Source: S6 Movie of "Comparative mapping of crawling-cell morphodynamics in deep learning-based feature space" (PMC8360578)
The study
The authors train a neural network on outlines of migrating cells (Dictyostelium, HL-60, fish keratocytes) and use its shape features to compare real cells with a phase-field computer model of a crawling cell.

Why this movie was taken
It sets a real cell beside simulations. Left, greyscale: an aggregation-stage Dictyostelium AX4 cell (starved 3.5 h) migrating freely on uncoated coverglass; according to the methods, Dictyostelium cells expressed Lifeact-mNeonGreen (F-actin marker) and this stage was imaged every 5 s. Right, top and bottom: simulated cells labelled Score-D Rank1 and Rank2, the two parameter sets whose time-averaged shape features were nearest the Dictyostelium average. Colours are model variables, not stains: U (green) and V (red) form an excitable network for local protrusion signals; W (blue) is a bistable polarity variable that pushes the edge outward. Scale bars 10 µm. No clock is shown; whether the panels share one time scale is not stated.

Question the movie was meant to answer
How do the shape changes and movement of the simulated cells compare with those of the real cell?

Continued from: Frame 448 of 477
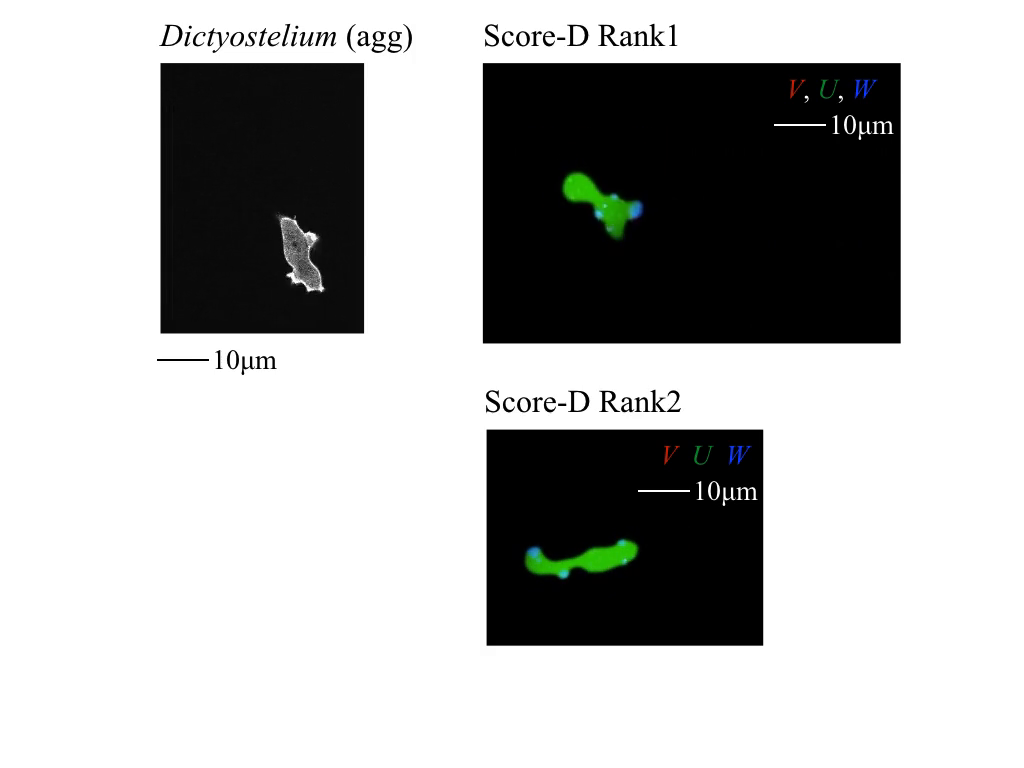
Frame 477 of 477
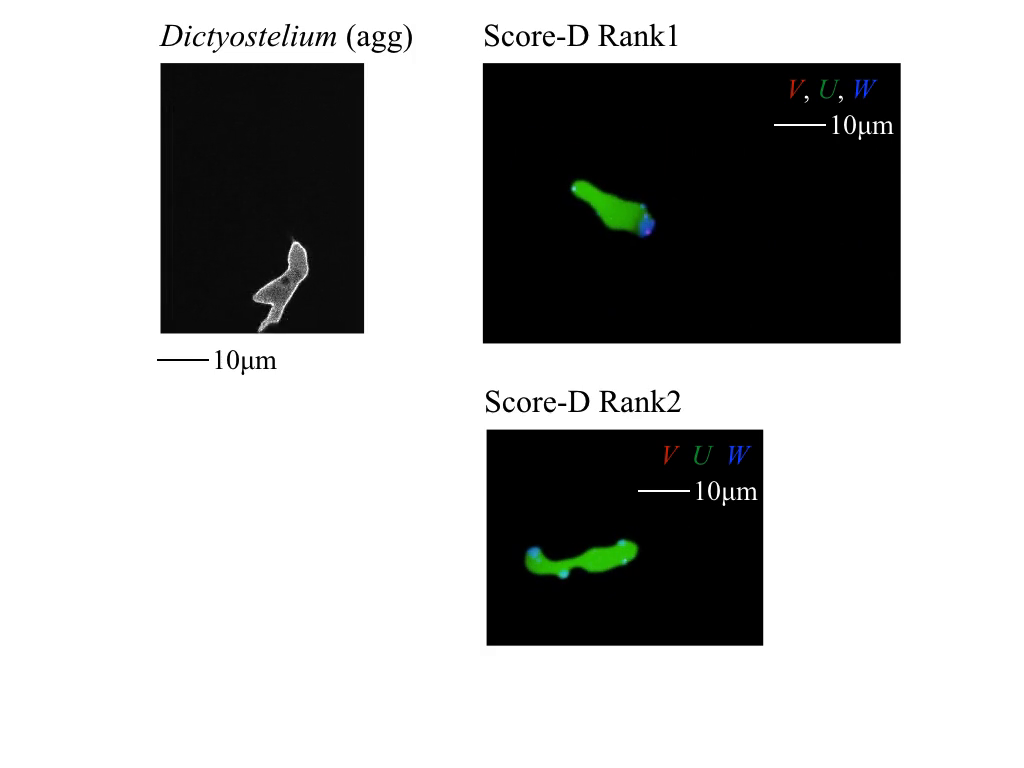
The Dictyostelium cell resolves its contest through a projection at one corner of its leading end. Lifeact fills this projection densely as it surges about 10 µm, while the rival corner and ragged flank projection are absorbed, probably by local branched assembly with cortical contraction elsewhere. Lifeact then falls to a rim and the arm hooks and stalls. A ruffle on its side then grows into a narrow second pseudopod at least 5-6 µm long, whose tip leaves the imaged area; it widens as cytoplasm enters, while the first arm shortens into a corner. The rear draws in by about 5 µm despite a brief Lifeact flicker there. Stalling before replacement again fits a front that expires.

Rank1's sideways cap wins as V appears with it; the other corners merge and the rear becomes a tapered tail. It then stays unchanged, as Rank2 does throughout, probably because their playback ended, so this is not evidence of stable polarity. Both models reproduce front replacement, splitting and reversal, but resemblance does not show that the real cell uses the same circuit.

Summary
The Dictyostelium cell crawls by repeatedly making, abandoning and replacing pseudopods. Lifeact-rich F-actin fills a growing tip, cytoplasm follows, and the tip then dims to a cortical rim and stalls while other parts draw in, probably by myosin-driven contraction. The clearest cycles are fork selection (frame 3), a turn at the front (72-102), end swaps (166-237), a curved pseudopod about 13 µm beyond its base (278-298), its flank replacement (299-325), and a surge, stall and second pseudopod (449-477). My early "winners" rarely lasted, yet the cell's centre moved about 35 µm overall. Each cell image is shown twice, so at one image per 5 s the movie would span about 20 min, if no images were skipped. Firing from every end fits reports that cells starved about 3 h lack a stable front [PMC7725310].

In the simulations, W caps drive arms outward, then fade, divide or lose to other patches. Rank1 gains one dominant cap by frame 102, splits it (103-165) and reverses (299-325), ending about 33 µm from its start. Rank2 more often holds rival fronts and ends only about 13 µm away; its tail breaks off (254) and refuses (285). The simulations stop changing at frames 458 (Rank1) and 443 (Rank2).

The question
The movie answers this partly. Shapes match well on average: area is about 79, 83 and 83 µm² (cell, Rank1, Rank2), length 17, 18 and 18 µm, elongation 2.2, 2.5 and 2.4, and solidity 0.73, 0.76 and 0.79. All three bodies fork, bend and form Y-like outlines, with front replacement and reversal (real cell 166-237; Rank1 299-325; Rank2 352-391). The simulated shapes vary more widely, from compact to very thin (Rank1's elongation reaches about 7, the real cell's about 4). In movement, Rank1 resembles the real cell in net displacement. Up to frame 443 Rank2's path (about 80 µm) is about as long as the real cell's (about 74 µm) but doubles back, leaving it 12 µm away against the cell's 31 µm. The real cell makes fine spikes and ragged, hooked tips, whereas simulated fronts are smoother, and only Rank2 fragments. Speeds cannot be compared, because the simulations' time scale is unstated. One cell and two runs cannot establish a shared mechanism.

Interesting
1. The pseudopod often stalls before its successor appears (frames 299-325, 326-351, 449-477), although fronts overlap in 417-448, and in 210-237 the stalled tip loses its Lifeact only as the new front fires. Fronts may stop by themselves while still holding back rivals. In other Dictyostelium cells a growing pseudopod lowers the chance of starting a second about 3.5-fold, whereas stopping does not depend on other pseudopods [PMC7725310]. Confidence is moderate. Test: co-image a Ras or PIP3 reporter with Lifeact over many cells, and locally extinguish one front to see whether another fires sooner.

2. Quiet sites fire again (frames 136-165, 352-391 and 392-416), yet the cell still travels a net distance. Old sites may recover from refractoriness, with a weak directional memory; elsewhere, a roughly 20 s memory of pseudopod position and a 2 min, myosin-based memory of polarity are reported [PMC7877599]. Confidence is moderate for refiring and low for memory. Test: measure refiring intervals and turning statistics in many tracks, with and without myosin II or microtubules.

3. Rank1's V sometimes precedes W splitting (near frames 8, 107, 191 and 284-289), but also occurs without it (89, 217-233) or after patches separate (139, 174, 253). Over 28 V flares the number of W patches shows no average change afterwards, no different from chance. V may help fronts start or win, as at 369, rather than dictate splitting. Confidence is low, because small patches are hard to count. Test: use the model's own V and W values, and rerun it with V pulses removed or added.

